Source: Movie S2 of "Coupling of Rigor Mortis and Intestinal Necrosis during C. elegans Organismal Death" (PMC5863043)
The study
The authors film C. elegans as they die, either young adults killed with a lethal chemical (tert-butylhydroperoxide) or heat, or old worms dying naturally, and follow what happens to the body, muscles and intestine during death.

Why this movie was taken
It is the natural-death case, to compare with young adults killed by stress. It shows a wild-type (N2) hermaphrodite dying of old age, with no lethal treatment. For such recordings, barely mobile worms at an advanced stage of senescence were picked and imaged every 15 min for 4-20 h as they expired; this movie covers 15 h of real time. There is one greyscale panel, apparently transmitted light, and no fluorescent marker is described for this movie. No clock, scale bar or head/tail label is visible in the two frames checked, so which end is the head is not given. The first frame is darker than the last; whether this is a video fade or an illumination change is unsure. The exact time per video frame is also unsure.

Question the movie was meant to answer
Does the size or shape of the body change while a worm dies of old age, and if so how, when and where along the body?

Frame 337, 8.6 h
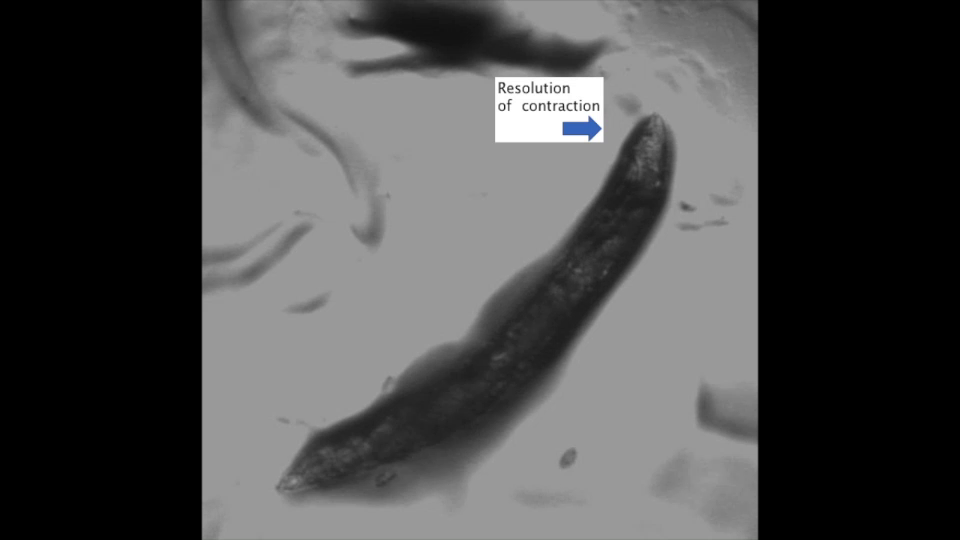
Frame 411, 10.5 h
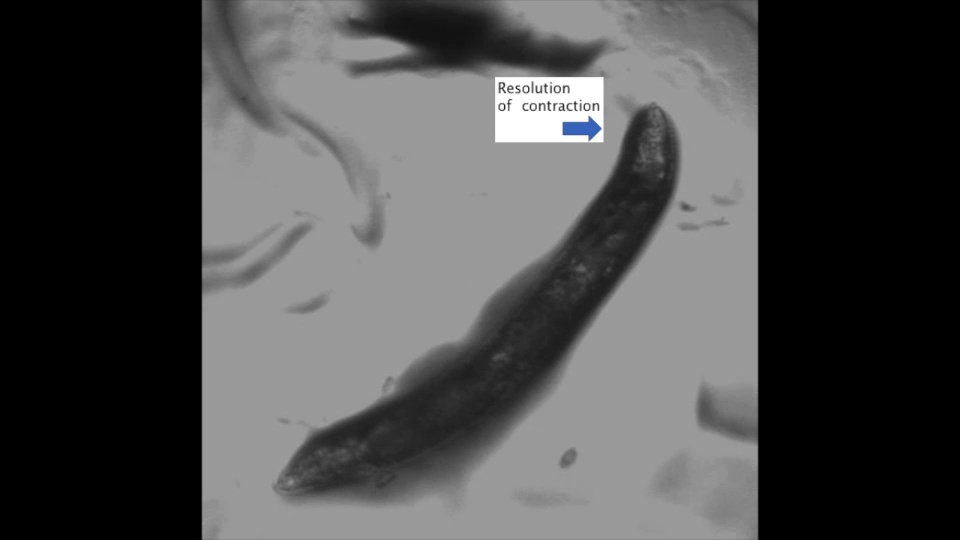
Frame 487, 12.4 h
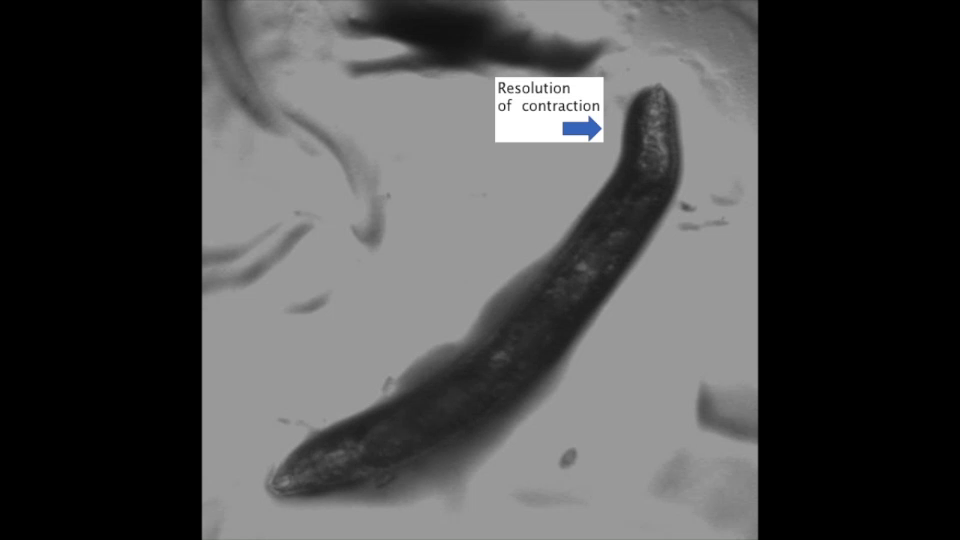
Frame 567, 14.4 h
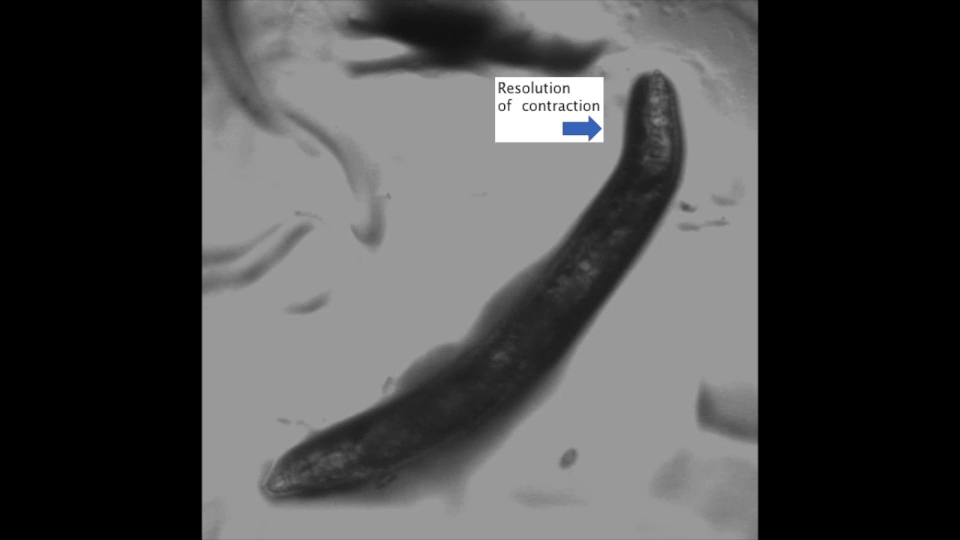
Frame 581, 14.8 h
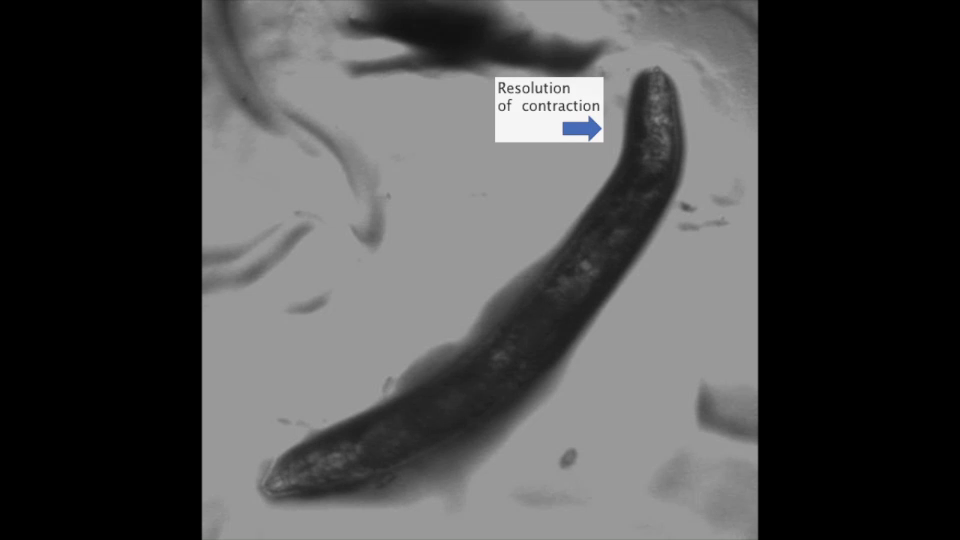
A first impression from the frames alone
After the death contraction the body lengthens well past its pre-contraction length instead of returning to it. Seen: my measurements put the midline about 5% shorter at 5.6-7.2 h than at 3.1 h, near its starting length by 10.5 h, and about 8% longer by 15.0 h, with no plateau. The ends become fuller and midbody width changes little. Established: longitudinal muscle acts against cuticle elasticity and internal pressure. Inference: simple rigor resolution should restore the earlier length, so something else is needed. The baseline may have been held short by resting tone that is now lost, water may be entering as osmoregulation fails, or the cuticle may be yielding. A longer body with fuller ends would mean a volume gain unless the hidden depth shrinks.

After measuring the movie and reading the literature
Dying old worm shrinks, then outgrows its length
In the one worm filmed dying of old age, the body shortened by about 6% and then lengthened until it measured about 7-8% longer than before death, mostly at the head end; whether it really took up volume is untested.

In the only natural-death worm available (1 of 1), the body does not settle back to its old length after the death contraction. The midline goes from about 588 px to about 555 px and then to about 632 px, 7-8% past the start and still rising when the movie ends. Background marks move together by no more than 3 px, so this is not zoom or drift. Four stress-death movies do not repeat it (0 of 4), but they stop during recovery.

The tests that would settle the cause could not be run: there is no depth, no change of osmolarity and no second worm.

The gain is uneven. The mid-trunk hardly moves, while the front is drawn in and then pushed out beyond its old place. Two-dimensional tracking of texture, started before death, puts the pharynx/gut edge about 15% further from a trunk landmark at the end, with round-trip errors of several pixels. Thus the overshoot is not only the head uncurling. The picture is less tidy toward the tail: the stretch just behind mid-trunk lengthens about 9%, the tail itself by under 2%, and one posterior track failed. Width is level at mid-trunk but narrows 2-4% at four other stations.

Swelling of dying tissue after rigor release is my preferred account, at about even odds. Tilt of the front before death, flattening of a limp corpse and loss of resting tone all remain possible. The head was bent, blurred and partly clipped at the start, which makes the baseline the weakest number.

The source paper plots a similar overshoot for peroxide-killed young adults, about 1.03 in wild type and up to 1.10 in mutants, while the text says initial length is regained, and it proposes osmotic swelling. Against generality, heat-killed and older peroxide-killed worms in the same paper stay at or below about 1.0. For old age it shows contraction size and wave type only. The nearest other paper, PMC9524676, already reports expansion at natural death across nematodes and names rigor mortis or osmotic causes.

What is left is small: one worm in which the expansion passes the pre-death length and is mostly anterior. Many old worms measured in 3D, at different osmolarities, would test it.

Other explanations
1. Tilt or curl of the front before death, making the baseline short: about 20% as main cause, a likely contributor. For: bent, blurred, partly clipped head that unbends over 0-3 h. Against: about +15% in a region behind the pharynx with trackable texture would need about 29 degrees of tilt. Not excluded without depth.
2. Flattening/spreading of a limp corpse: about 25%, can coexist with swelling. For: corpses described as limp. Against: trunk does not widen.
3. Loss of resting tone: about 25% as contributor. For: unc-60, which hardly contracts, ends about 1.045, though this also fits swelling. Against: unc-54 ends only about 1.0; the rise continues for hours.
4. Cuticle yielding: about 10%, untested.
5. Zoom, drift, splice, threshold: excluded as main cause.
6. Darkening reveals a hidden clipped tip: part of the tip shift at most; does not move internal landmarks.
Shares overlap.

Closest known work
Nearest: PMC9524676 (Oswal et al. 2022; passages opened). Wild-type worms dying of old age show gradual decrease then sudden increase in apparent body size, then plateau and decline; used as a death marker and seen in five other nematode species; attributed to rigor mortis or osmotic phenomena. Differs: scanner-level whole-body size, no regional map, no comparison with pre-contraction length in the passages read; it reports a plateau, not seen here.
PMC5863043 (source, opened): contraction then elongation; overshoot plotted for tBOOH young adults.
PMC3865717 (Stroustrup 2013): could not be opened.
PMC3720247 and PMC5457527: seen in search only, not opened.
Left as new: in one naturally dying worm, overshoot past pre-death length, mostly anterior.

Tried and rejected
Zoom/drift, splice and threshold choice rejected as causes. Head curl as the whole explanation weakened, not excluded. My earlier statement that the whole trunk is static was wrong and is narrowed to the mid-trunk (s=220-340). Earlier '+20% anterior' is reduced to about +15% behind the pharynx by the 2D tracks. Repeat in other movies failed for lack of duration; mmc7 segmentation was unstable and discarded. Searches found no regional map of natural death.

